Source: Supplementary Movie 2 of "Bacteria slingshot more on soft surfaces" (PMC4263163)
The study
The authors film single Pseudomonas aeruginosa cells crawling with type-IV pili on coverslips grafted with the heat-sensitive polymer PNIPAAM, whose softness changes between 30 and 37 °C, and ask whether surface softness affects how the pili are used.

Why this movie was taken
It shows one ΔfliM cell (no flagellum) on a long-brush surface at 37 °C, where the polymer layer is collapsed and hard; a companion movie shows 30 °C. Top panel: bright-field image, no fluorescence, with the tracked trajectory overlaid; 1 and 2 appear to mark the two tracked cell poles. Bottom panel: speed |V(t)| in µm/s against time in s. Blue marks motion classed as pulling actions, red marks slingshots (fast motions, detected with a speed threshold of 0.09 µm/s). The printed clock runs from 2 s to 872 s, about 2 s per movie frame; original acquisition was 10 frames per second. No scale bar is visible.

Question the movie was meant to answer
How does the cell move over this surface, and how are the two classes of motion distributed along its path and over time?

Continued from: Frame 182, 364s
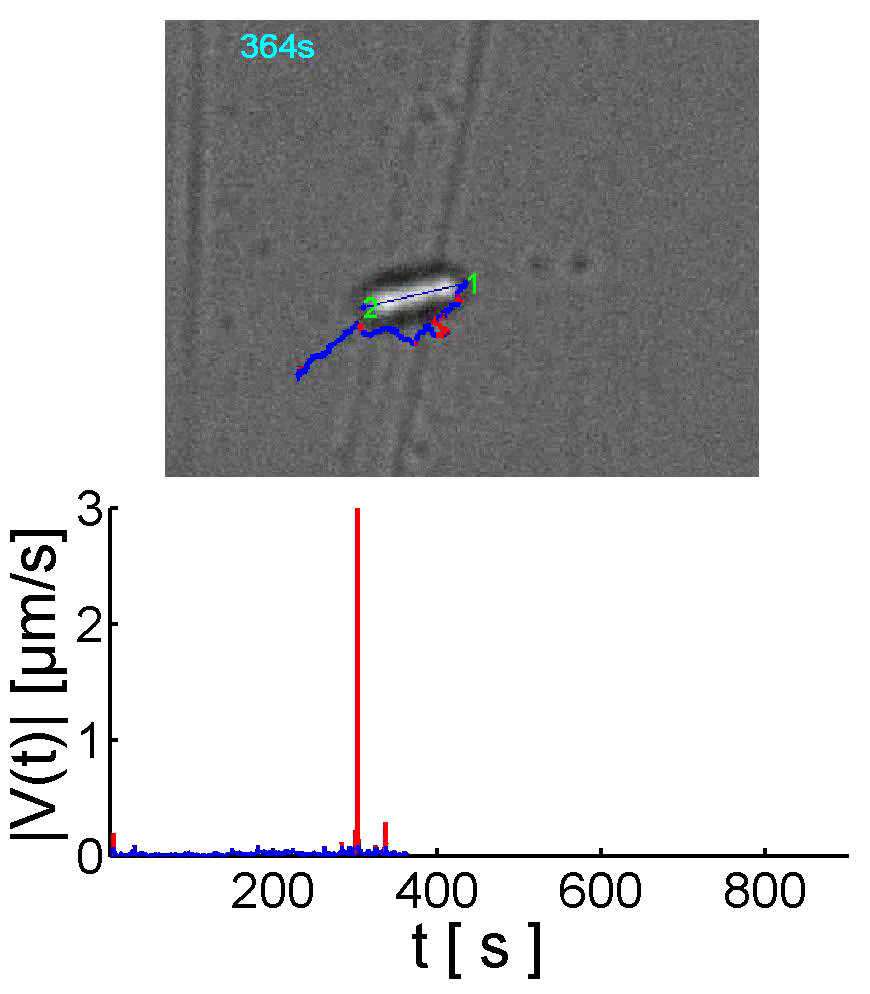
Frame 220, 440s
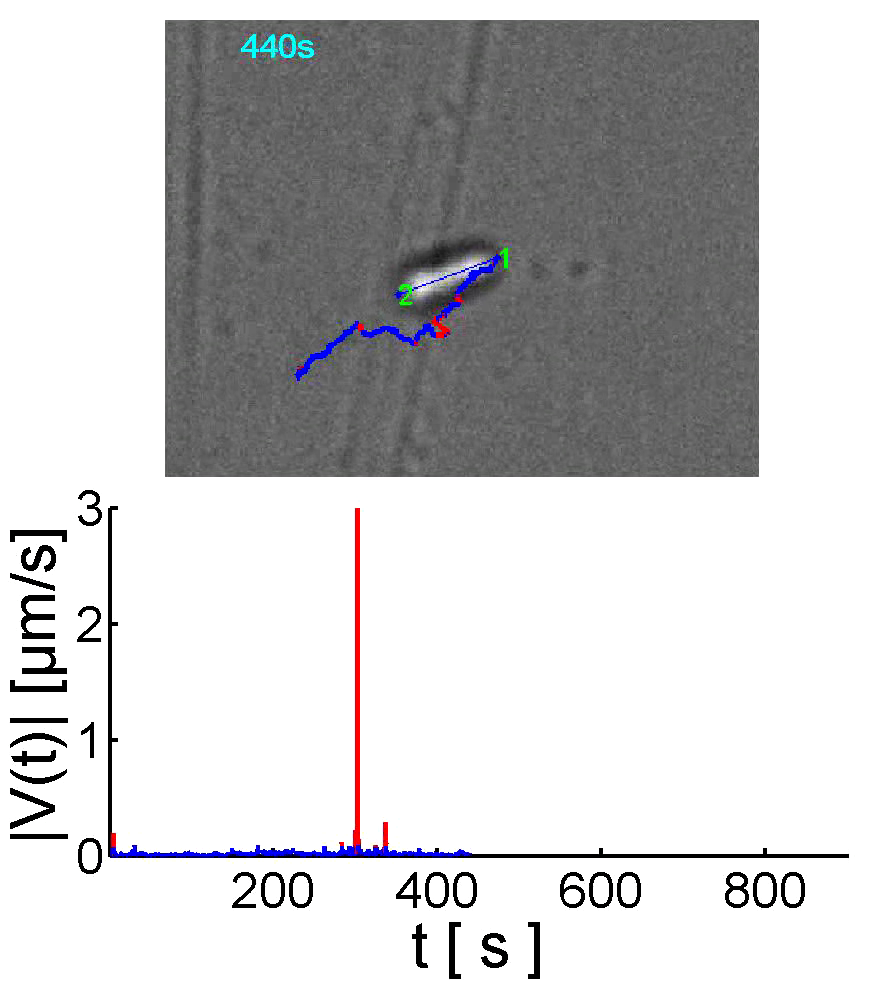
The cell hauls itself on by pulling alone, and pole 1 still leads. Over 76 s both poles gain about 0.35–0.4 body length, similar to the 72 s stretch before the large snap, yet no new slingshot is marked and the speed trace stays below threshold. The cell can therefore cover this distance without tension releases, and the earlier snap has left no lasting change in pace or polarity.

Traction is uneven, however. The cell moves obliquely until about 376 s, creeps more slowly, nearly along its axis by 402–428 s, then speeds up as pole 1 steps sideways by 440 s. The rod turns about 7°, mostly after 414 s. Pilus engagement probably shifted late, with a new pilus pulling to that side or an opposing one letting go gently; locally weaker body adhesion could look similar. If opposing pili detached, they did so under little load, since nothing snapped.

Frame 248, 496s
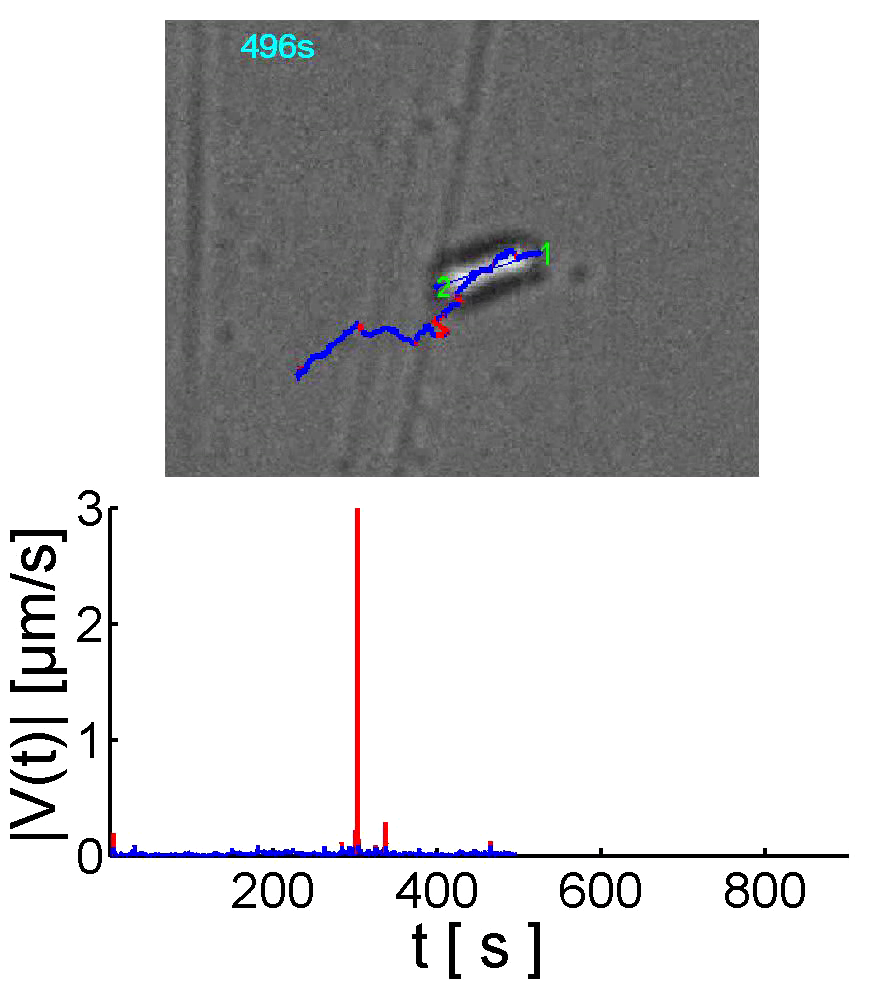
A small release again redirects the cell, after which it pulls on more nearly along its own axis. Until about 458 s pole 1 keeps heading obliquely to the side it took at 440 s. By 468 s it has swung back by nearly a tenth of a body length while still edging forward, and pole 2 advances with little sideways motion, so the rod turns only about 3°. The path carries a short slingshot mark here, and the trace peaks just above threshold, near 0.12 µm/s at about 466 s.

A pilus holding the front to that side probably let go under modest load, although a freed patch of envelope could do the same. From 468 to 496 s both poles then gain about a fifth of a body length by pulling, as if the remaining pili were better aligned. This repeats the turn-then-haul sequence near 182 s, but pace before the turn was about the same, so the release gives no clear speed benefit. Pole 1 still leads.

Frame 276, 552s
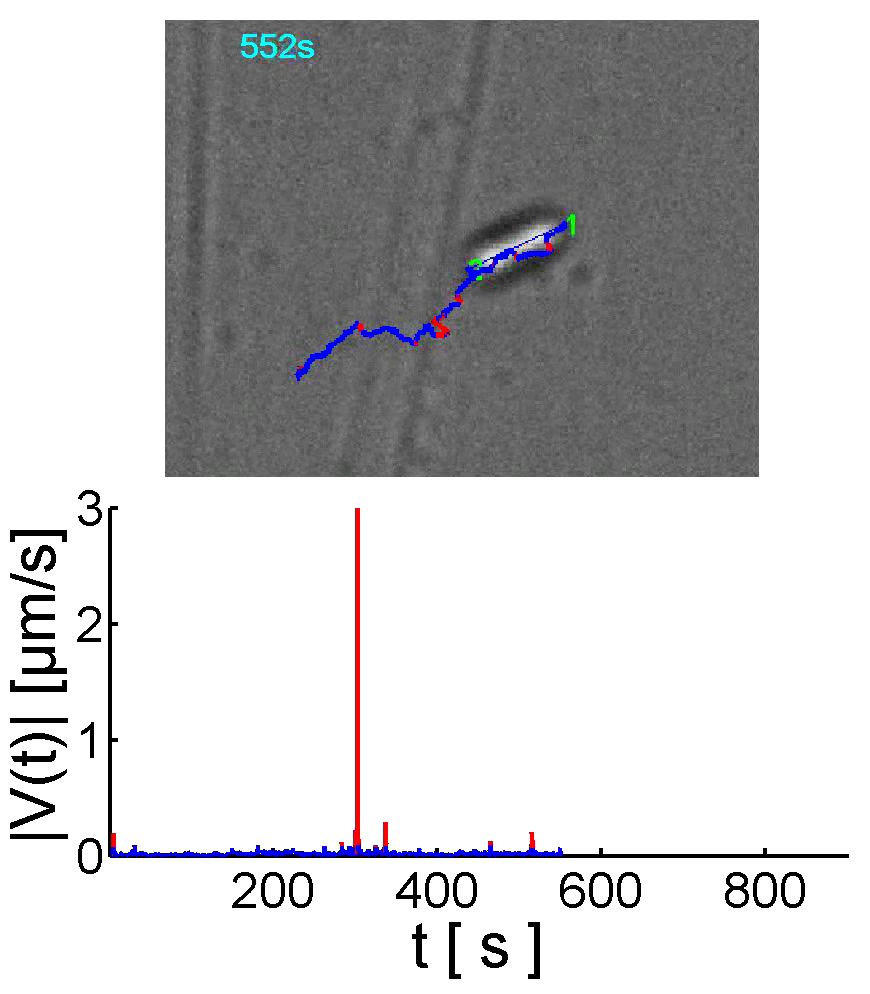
The cell's front is released again, this time toward the opposite side from the 466 s release, and pulling then resumes in a new direction. Until about 514 s both poles advance about 0.15 body length, close to the cell axis. By 524 s pole 1 has moved sideways by about an eighth of a body length with almost no forward gain, while pole 2 shifts roughly half as far, so the rod turns about 4°. The slingshot peak near 516 s is about 0.2 µm/s.

Releases toward alternate sides suggest a tug-of-war between pili, with whichever side loses its hold determining the swing. This speed is low enough that retraction under suddenly reduced load, or a freed envelope patch, could also explain it.

Both poles then gain nearly a fifth of a body length by 552 s, obliquely toward the swing side and no faster than before. Again the slingshot redirects the cell, while pulling supplies the progress, and pole 1 still leads.

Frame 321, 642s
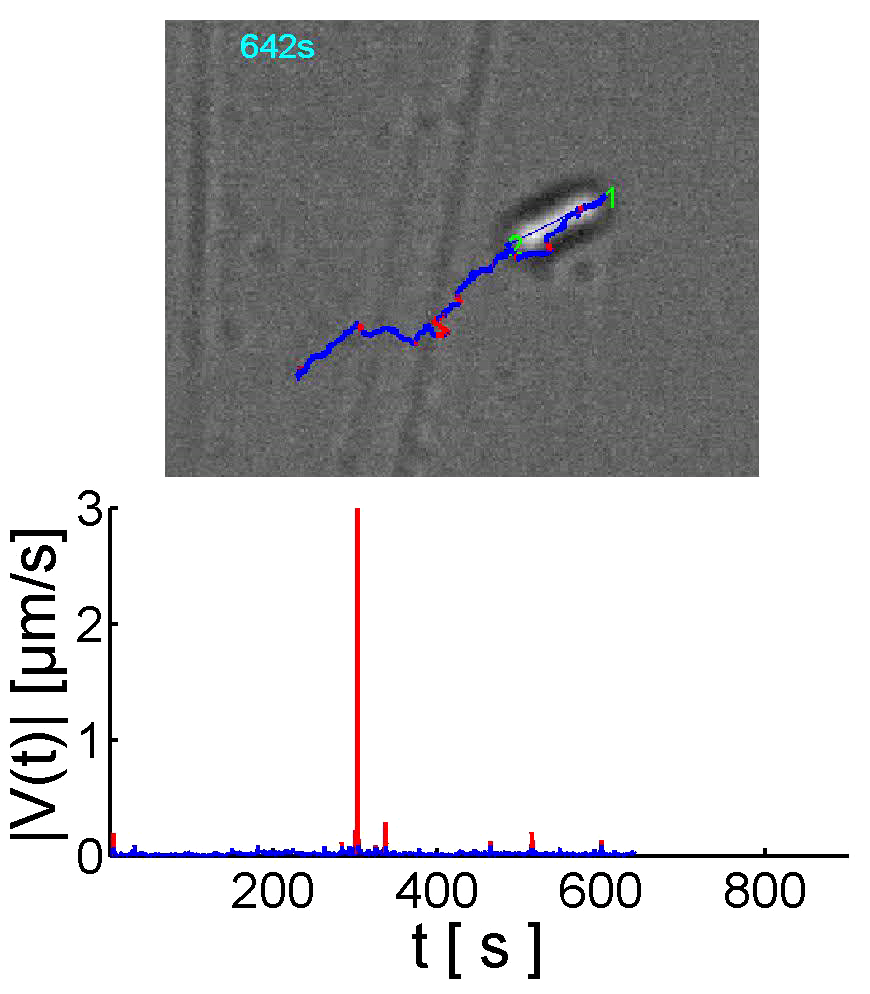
The cell keeps hauling itself forward with pole 1 leading, and one weak release again marks a change of heading. Both poles gain about 0.45 body length in 90 s, a pace like earlier pulling stretches, and the rod barely turns, so its rear is sliding along rather than acting as a pivot.

Until about 598 s the cell moves obliquely, continuing toward the side it took after the 516 s release. A short slingshot mark then lies at the bend in pole 1's path, with a peak of only about 0.13 µm/s near 600 s. Unlike the two releases before it, this one does not swing the front sideways: the body hops forward by about 0.05 body length within 2 s, close to its own axis. By 612 s it has advanced about a tenth of a body length, and it then pulls on nearly along that axis.

A rear or side attachment that resisted the front pili probably gave way under modest load, leaving better-aligned pili to pull; a freed envelope patch or a newly attached forward pilus could do the same. The 304 s snap remains unmatched.

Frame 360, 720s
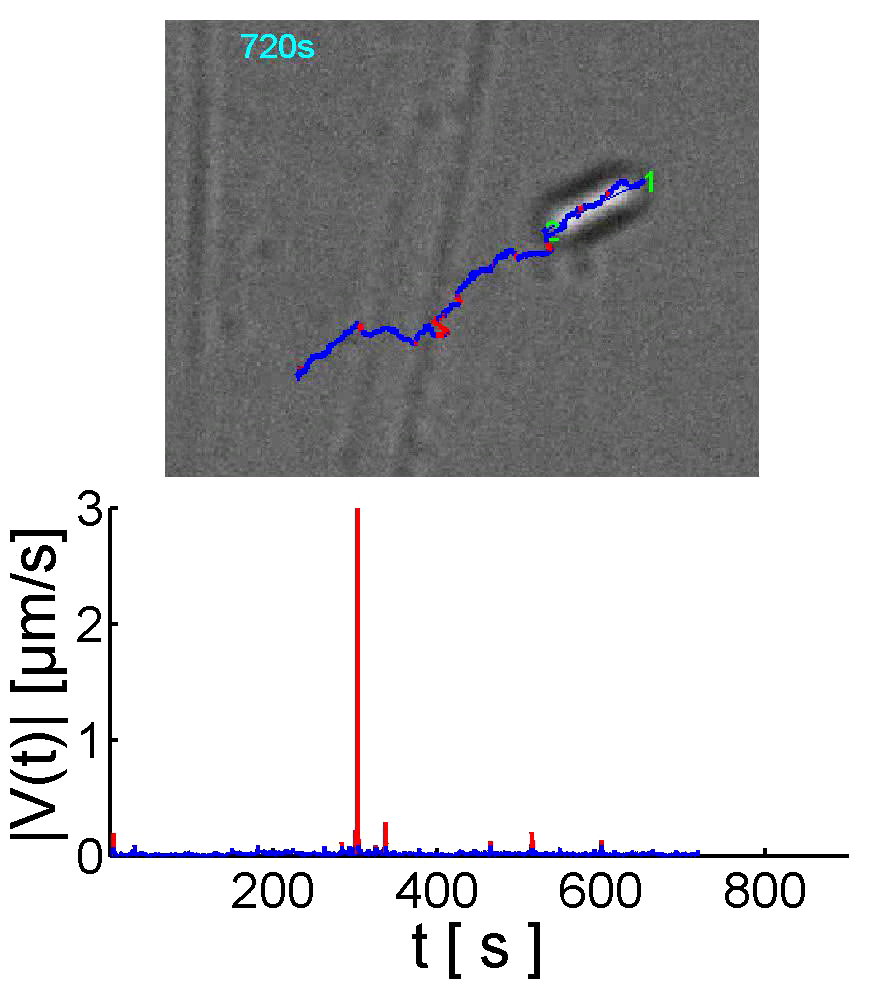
The cell keeps hauling itself forward with pole 1 leading, now switching the side of its pull without a clear slingshot. Both poles gain about 0.35–0.4 body length in 78 s, a typical pulling pace, and the rod tilts only a degree or two and back, so the rear slides along with the front.

Soon after 642 s the path carries a tiny slingshot mark and pole 1 turns obliquely, toward the same side as after the 516 s release. The speed trace shows no distinct peak there, so any release was at or near threshold and could be tracking noise. Between about 682 and 706 s the whole cell veers to the other side, some 40–55° off its long axis, without turning, and gains ground a little more slowly. It then heads closer to its axis again and advances faster by 720 s.

Pili on the two sides of the front probably still trade dominance, but with little stored tension: one may have let go under low load, or a new one attached. Uneven body adhesion could also steer the cell. Slingshots therefore often accompany turns here, but are not required for them.

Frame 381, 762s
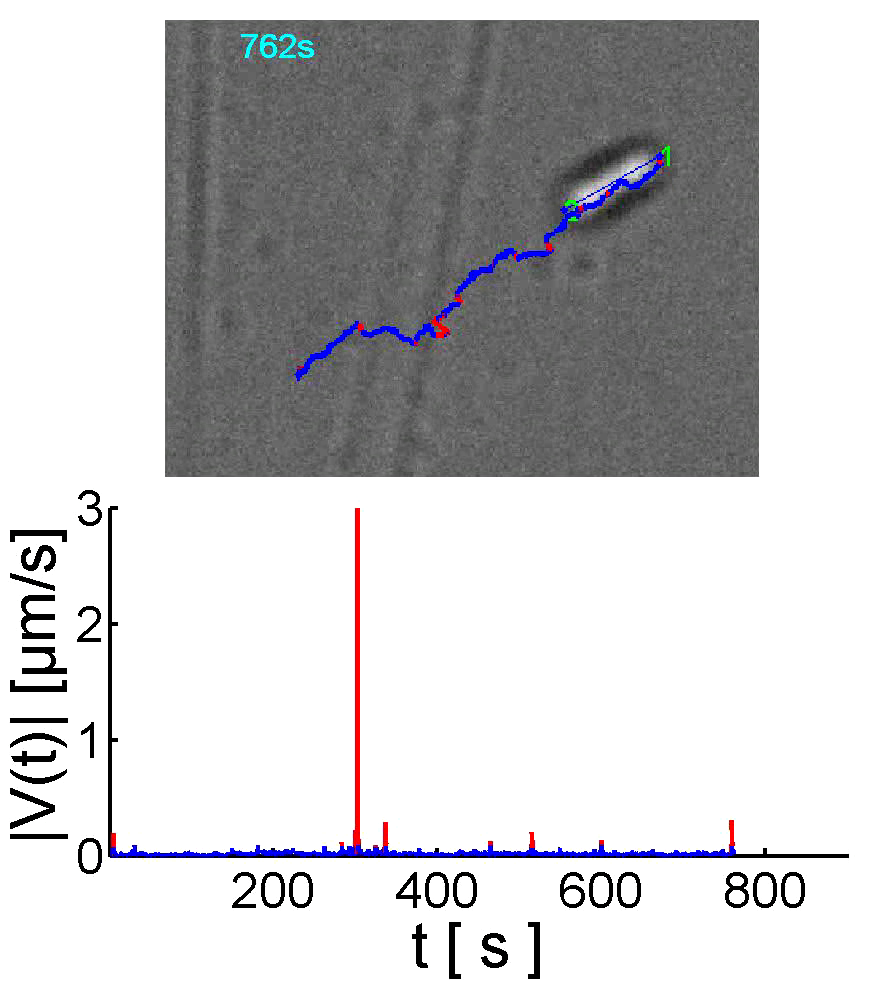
The cell makes its largest slingshot since the 304 s snap, narrowly, and this time the whole body shifts sideways instead of swinging its front. Until about 754 s it is hauled by pulling alone, with pole 1 leading. Both poles gain about a fifth of a body length while the rod turns only a couple of degrees. The path looks oblique, but the surface itself drifts slowly by about 0.05 body length over these seconds, and relative to it the cell moves nearly along its own axis.

By 762 s both poles have moved together by a further 0.06–0.08 body length, almost purely sideways, leaving the earlier path along the body's opposite flank. The trace peaks near 760 s at about 0.3 µm/s, similar to the 338 s event, when the rod turned about its rear. This jump is far too quick to be drift.

The lack of rotation suggests that resistance gave way along the body, or that a pilus detached while the net pull acted near the middle. Pili already tensed on that side probably drew the cell across. Retraction under suddenly lower load remains possible at this speed.

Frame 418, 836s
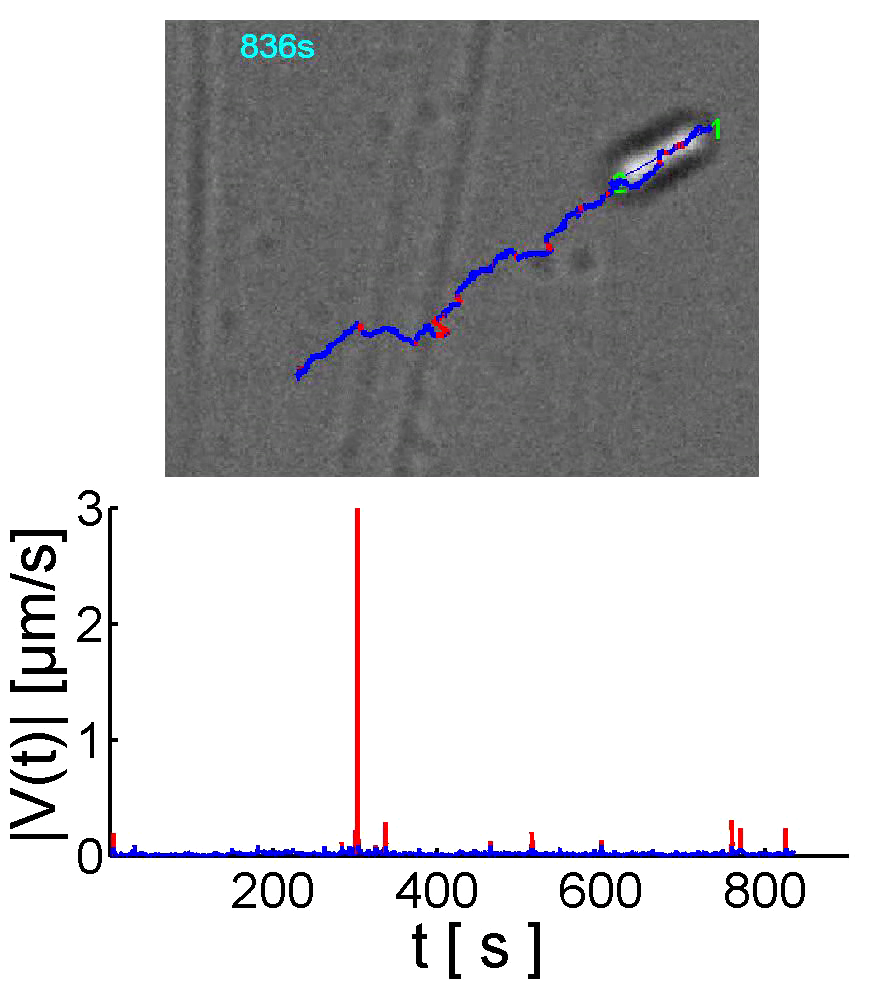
The cell now releases tension more often and gains ground somewhat faster, with pole 1 still leading. Both poles advance about half a body length in 74 s, nearly along the cell axis. Two new slingshots peak at about 0.24 µm/s, near 770 and 825 s.

By 774 s pole 1 has moved about 0.15 body length forward and back from the side it took at 760 s. Pulling then carries the cell along, turning obliquely toward that first side again by 824 s. By 836 s the whole cell has veered back, about 30° off its axis, while gaining about a tenth of a body length; the rod itself turns by only a degree or two. Pili holding the cell to one side probably detached each time, letting opposing pili take over; freed envelope or retraction under lower load could look similar.

Slingshot marks laid between 786 and 798 s have no distinct speed peak, so any release there was weak. Three clear releases within about 65 s suggest clustering, but one cell cannot establish it. Pulling still covers most of the path.

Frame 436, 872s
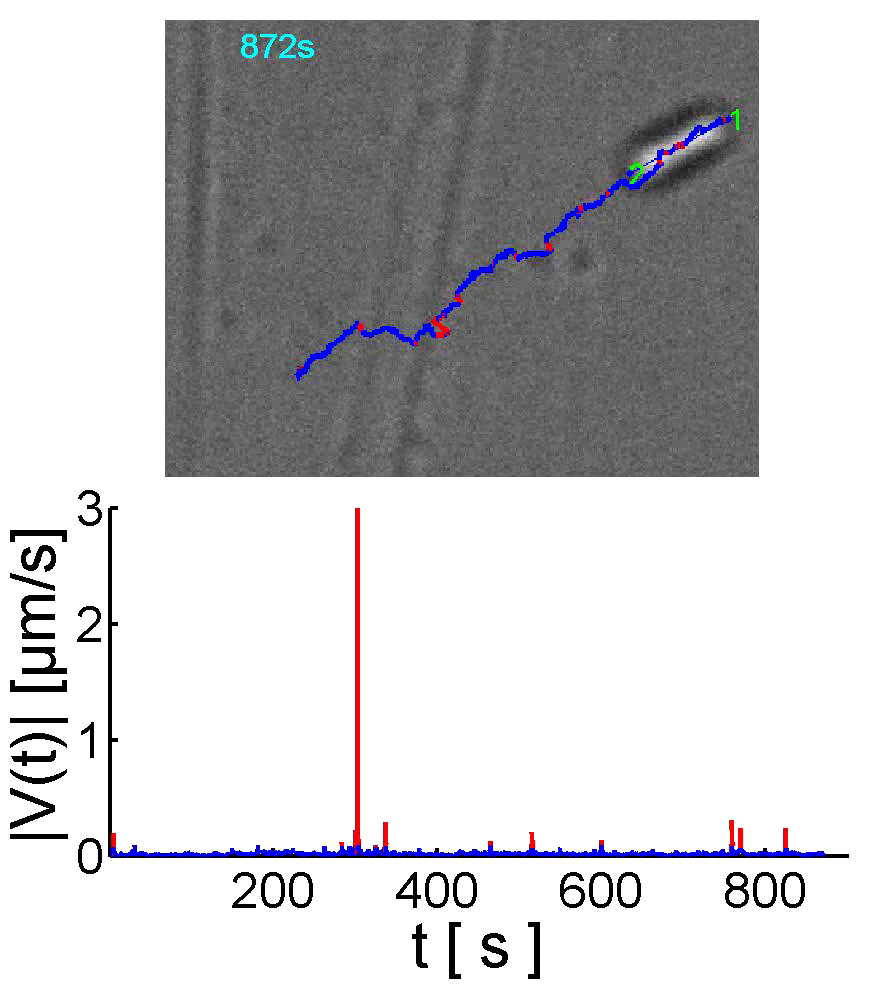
The cell ends the recording as it spent most of it, hauled slowly by its pili with pole 1 still leading. Over 36 s both poles gain nearly a fifth of a body length, close to the cell axis, and the rod turns only about a degree. The rear slides along with the front, so the pull is probably well aligned. No new slingshot peak appears, so the cluster of releases ending near 825 s does not continue. A tiny slingshot mark near the tip, where pole 1 steps forward after 866 s, has no distinct peak; it may be a very weak release or tracking noise.

Over the whole movie the cell travels more than four body lengths without reversing, so pilus traction stayed polarized. Pulling fills most of the time and path, while sparse, mostly weak slingshots cluster at bends and redirect the cell; only the 304 s snap suggests a large stored load. Whether the hard surface sets this balance needs the 30 °C comparison.

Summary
This *Pseudomonas aeruginosa* cell, lacking a flagellum, crawls by type-IV pili that extend, stick and are retracted by PilT (known from other work; no pili are visible here). From 2 to 872 s it travels about 4.7 body lengths with pole 1 always leading, so traction probably stayed biased to that pole. Slow pulling, mostly below the 0.09 µm/s threshold, drives nearly all the progress (over 90% of the net advance), often obliquely to the long axis. Small slingshots punctuate it: at threshold near 30, 182 and 326 s, barely above it near 284, 466 and 600 s, and about 0.2–0.3 µm/s near 6, 302, 338, 516, 760, 770 and 825 s. Many accompany a swing of the front or a sideways shift, after which the cell pulls in a new direction; the one near 600 s is a forward hop. At 304 s the body snaps sideways and slightly back at 3 µm/s or more, the top of the axis. Probably one loaded pilus detached and the opposing pili recoiled, but body adhesion giving way could also explain it. Pulling resumed without reversal, still toward the side of the snap.

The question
The cell moves by persistent, slow pulling along a gently bent path. Slingshots are brief and sparse, with roughly eleven clear peaks in 872 s. They sit mostly at bends, group around 284–338 s and 760–825 s, and are absent for long stretches, such as 338–466 s; some turns need none. The movie answers this clearly for one cell: the 364, 642 and 872 s frames show the path and speed trace together, and the 302–304 s frames show the snap. It answers only partly what each class means, because a speed threshold separates them, weak slingshots approach tracking noise, and the surface drifts slowly by up to about a tenth of a body length, which bends the path slightly. The companion 30 °C cell, on the swollen, softer layer, looks very different: over about 1300 s it has dozens of peaks above 0.5 µm/s, many reaching the top of the axis, and nearly half of its marked path is slingshot, against about a tenth here. That contrast suggests that this hard surface goes with less, not more, sudden release, but two cells at two temperatures cannot establish that hardness is the cause; many cells are needed.

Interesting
1. Pole 1 was crossing a line on the surface when the 304 s snap occurred, and the 182 s turn lies near a fainter line. Ridges or scratches may hold pili or envelope until tension builds. Confidence is low: later slingshots occur away from visible lines. Atomic-force maps aligned with many tracks would test it.

2. The body ends about 15° from its starting orientation and nearly aligned with its path, but not by a steady turn: it rotates about 10° one way by 178 s, about 18° back by 240 s, and then some 20° again, mostly after 334 s. Shifting pulls at the front may turn it, and drag on the rear may later align the rod passively. The rotation is clear; the cause is uncertain. Varying cell length or envelope adhesion should change the alignment rate.

3. Pole 1 keeps leading even after the backward recoil at 304 s. In this species the Pil-Chp system keeps pilus extension at the leading pole through local feedback from pilus contact, and its regulator PilH permits reversals (PMC10519157). That polarity may tolerate sudden loss of load. The persistence is clear, the mechanism a guess. Labelled pili and fluorescent PilB filmed during snaps, in wild type and Pil-Chp mutants, would test it.

